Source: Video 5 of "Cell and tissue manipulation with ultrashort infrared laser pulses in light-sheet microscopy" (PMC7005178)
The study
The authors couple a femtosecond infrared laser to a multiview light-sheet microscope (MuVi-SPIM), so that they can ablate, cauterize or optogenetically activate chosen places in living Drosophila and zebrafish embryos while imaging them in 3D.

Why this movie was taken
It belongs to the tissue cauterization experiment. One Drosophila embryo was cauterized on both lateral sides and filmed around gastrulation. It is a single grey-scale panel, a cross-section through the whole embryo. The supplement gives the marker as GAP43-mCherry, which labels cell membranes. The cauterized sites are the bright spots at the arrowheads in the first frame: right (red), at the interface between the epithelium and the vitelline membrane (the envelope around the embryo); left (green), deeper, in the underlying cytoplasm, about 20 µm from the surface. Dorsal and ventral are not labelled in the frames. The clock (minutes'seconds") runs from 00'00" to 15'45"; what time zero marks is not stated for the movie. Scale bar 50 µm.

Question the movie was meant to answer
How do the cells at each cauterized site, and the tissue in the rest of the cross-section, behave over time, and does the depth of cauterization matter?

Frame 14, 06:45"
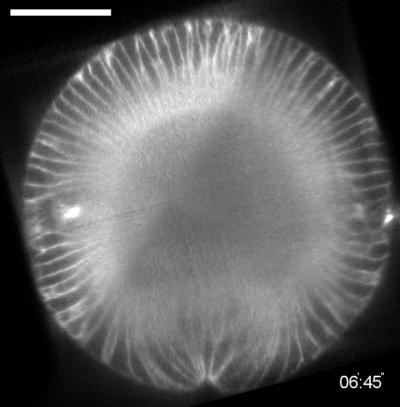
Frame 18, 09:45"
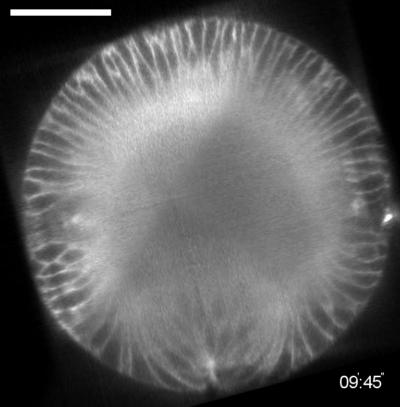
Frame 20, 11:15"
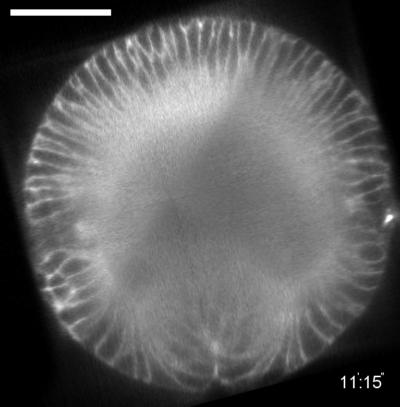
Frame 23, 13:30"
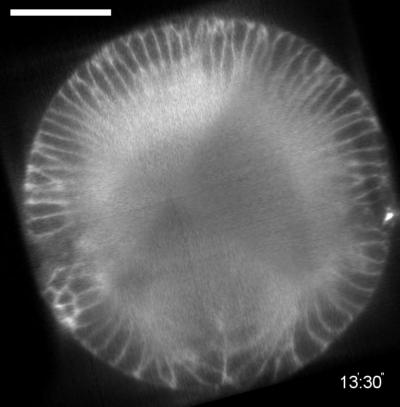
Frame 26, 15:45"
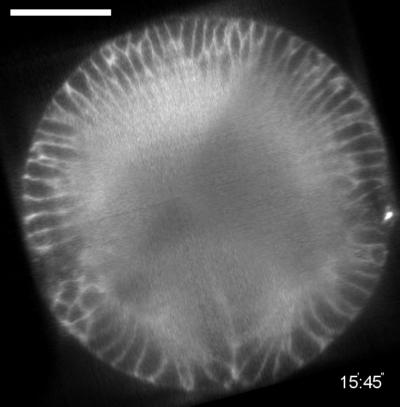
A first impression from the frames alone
Cells ahead of the moving deep burn crowd together while tissue closer to the furrow stretches. Seen: from about 08:15 the columns just ventral to the deep burn are replaced by short closed outlines. By 11:15-13:30 they form a tight cluster with a very bright membrane spot against the envelope at its ventral margin, and the cluster travels ventrally with the burn. Nearer the midline, ectoderm cells are wide and curved. Established: a sheet pulled only from the furrow should be stretched along its length. Inference: local crowding between the puller and the damaged patch would mean that the sheet is also pushed from behind, for example by lateral ectoderm moving ventrally, or that damaged cells buckle. The summary mentions the shapes but not this mechanical contradiction. Tilting of columns out of the section could produce the same outlines without any compression.

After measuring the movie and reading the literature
Cells beside deep burn change outline, not crowding
Beside a deep laser burn in one gastrulating fly embryo, tall cells come to look like two tiers of short closed outlines in cross-section, but face-on views of the same embryo show most of the cells there getting larger, so the outlines do not show squeezing from behind, and their cause is still open.

The mesoderm of this embryo folds inward and draws its flanks after it. Beside the deep, unanchored burn the first reader saw tall cells turn into a tight cluster of short ones and inferred a push from behind.

Two tests come first. Cells were followed one by one in Movie 4, the same embryo face-on. By 14:15, 31 of 35 cells ventral to the deep burn had grown in area at the 4 um layer and 32 of 36 at the 16 um layer. Tracked dorsoventral strain was positive in 61 of 64 positions along the burn, with the three exceptions small and at its posterior end. That speaks against crowding. The second test went against my own first explanation. If the section were cutting different neighbours at different depths, neighbours should be mismatched between layers more often here than elsewhere; they were not (28-33% here, 27-38% in two regions without the cluster), and the tissue slid through the section by only about 2 um. The matching cannot see leans beyond about half a cell.

What is seen remains. From about 9 minutes the columns become closed polygons in two tiers that persist and move with the tissue. The share of membrane parallel to the surface rises from 0.06 to about 0.5, and stays at or below 0.29 in six other zones. A bright patch at the margin moves too, but near a fusion boundary. Cells nearer the furrow stretch.

Some measurements do not fit. In the section the cluster shortens by about 9% with end points placed by eye, while the face-on tissue lengthens. It also narrows along the body axis by 4-6%, as it does near the shallow burn. Strain is negative further ventrally in the deeper layer. The section could not be located in Movie 4, so an exception at that one line is possible.

The cause of the two-tier outlines is therefore untested. Sectioning and local damage are about equally likely. Cell height and anything below 16 um cannot be seen in the movies opened, and shape does not measure force.

Figure 4, the text and the captions state that this flank stays mobile and do not discuss the outlines. Rauzi and colleagues (PMC4846315) already described a compact lateral cohort and ventral pull using such burns. Only the outlines beside one burn in one embryo are left as new, and they do not support the mechanical contradiction.

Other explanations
For the outlines: (a) Sectioning of interlocked or leaning cells, 40%. For: weaker closed outlines also appear on the dorsal sides of both burns (0.21 and 0.25); cells face-on look intact. Against: cell-by-cell mismatch is no higher than in places without the cluster, drift is small, and regional lean changes by 1.5 um or less at 105 of 105 points, although the tier boundary lies near 12-17 um depth and should fall within or next to the sampled layers. (b) Local damage: shortening, rounding or repacking next to the deep burn, 40%. For: strongest right beside the deep burn, 1 of 7 zones; outlines persist for ten frames and move with the tissue. Against: 31 of 35 and 32 of 36 cells enlarge with regular shapes. Not tested: cell height and anything below 16 um. (c) Push from behind by lateral ectoderm, 10%. For: about 9% shortening in the section; compression reported before invagination in PMC9081377. Against: cell counts and strain above, and stretch on the dorsal side of the burn (+0.14 to +0.19). Shape cannot measure stress; no cut was made. (d) Fusion, bleaching or frame artefact, 10%: brightness near the seam is affected, the moving polygons less so.

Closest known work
Nearest: PMC4846315 (Rauzi 2015, opened by passages): light-sheet with infrared cauterization; lateral cells move ventrally as a compact cohort, ventro-lateral cells stay stretched when the ectoderm is blocked, dorsal cells stretch, tissue can tear off a fixed wound, indicating ventral pull. Same: uneven stretch and free versus fixed flanks. Left as new: only the two-tier outlines beside one unanchored deep burn, cause unknown; not in the passages read. PMC11081494 (opened by passages): mesoderm pull stretches ectoderm cells dorsoventrally, falling off laterally; no burns in the passages read. PMC9081377 (opened by passages): lateral ectoderm shows signs of compression by ablation before invagination, so pushing is already proposed. PMC6063940 (scutoids, search opening only): different neighbours apically and basally.

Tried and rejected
Sectioning as the preferred cause: lowered from 60% to 40% after the cell-by-cell test. TV-L1 flow gave no output; iterative Lucas-Kanade worked, warp correlation 0.93-0.95. Matching the section to a Movie 4 column failed. The constant layer offset (-4, +6 px), the same on both flanks and at all times, was treated as panel misregistration. Small-window layer correlation gave outliers of 5-7 px at low correlation beside both burns and was not used. Outline counts are unreliable across seams and depth cut-off. Flow strains inside the cluster in the section scatter from about -0.6 to beyond +1 and were not used.

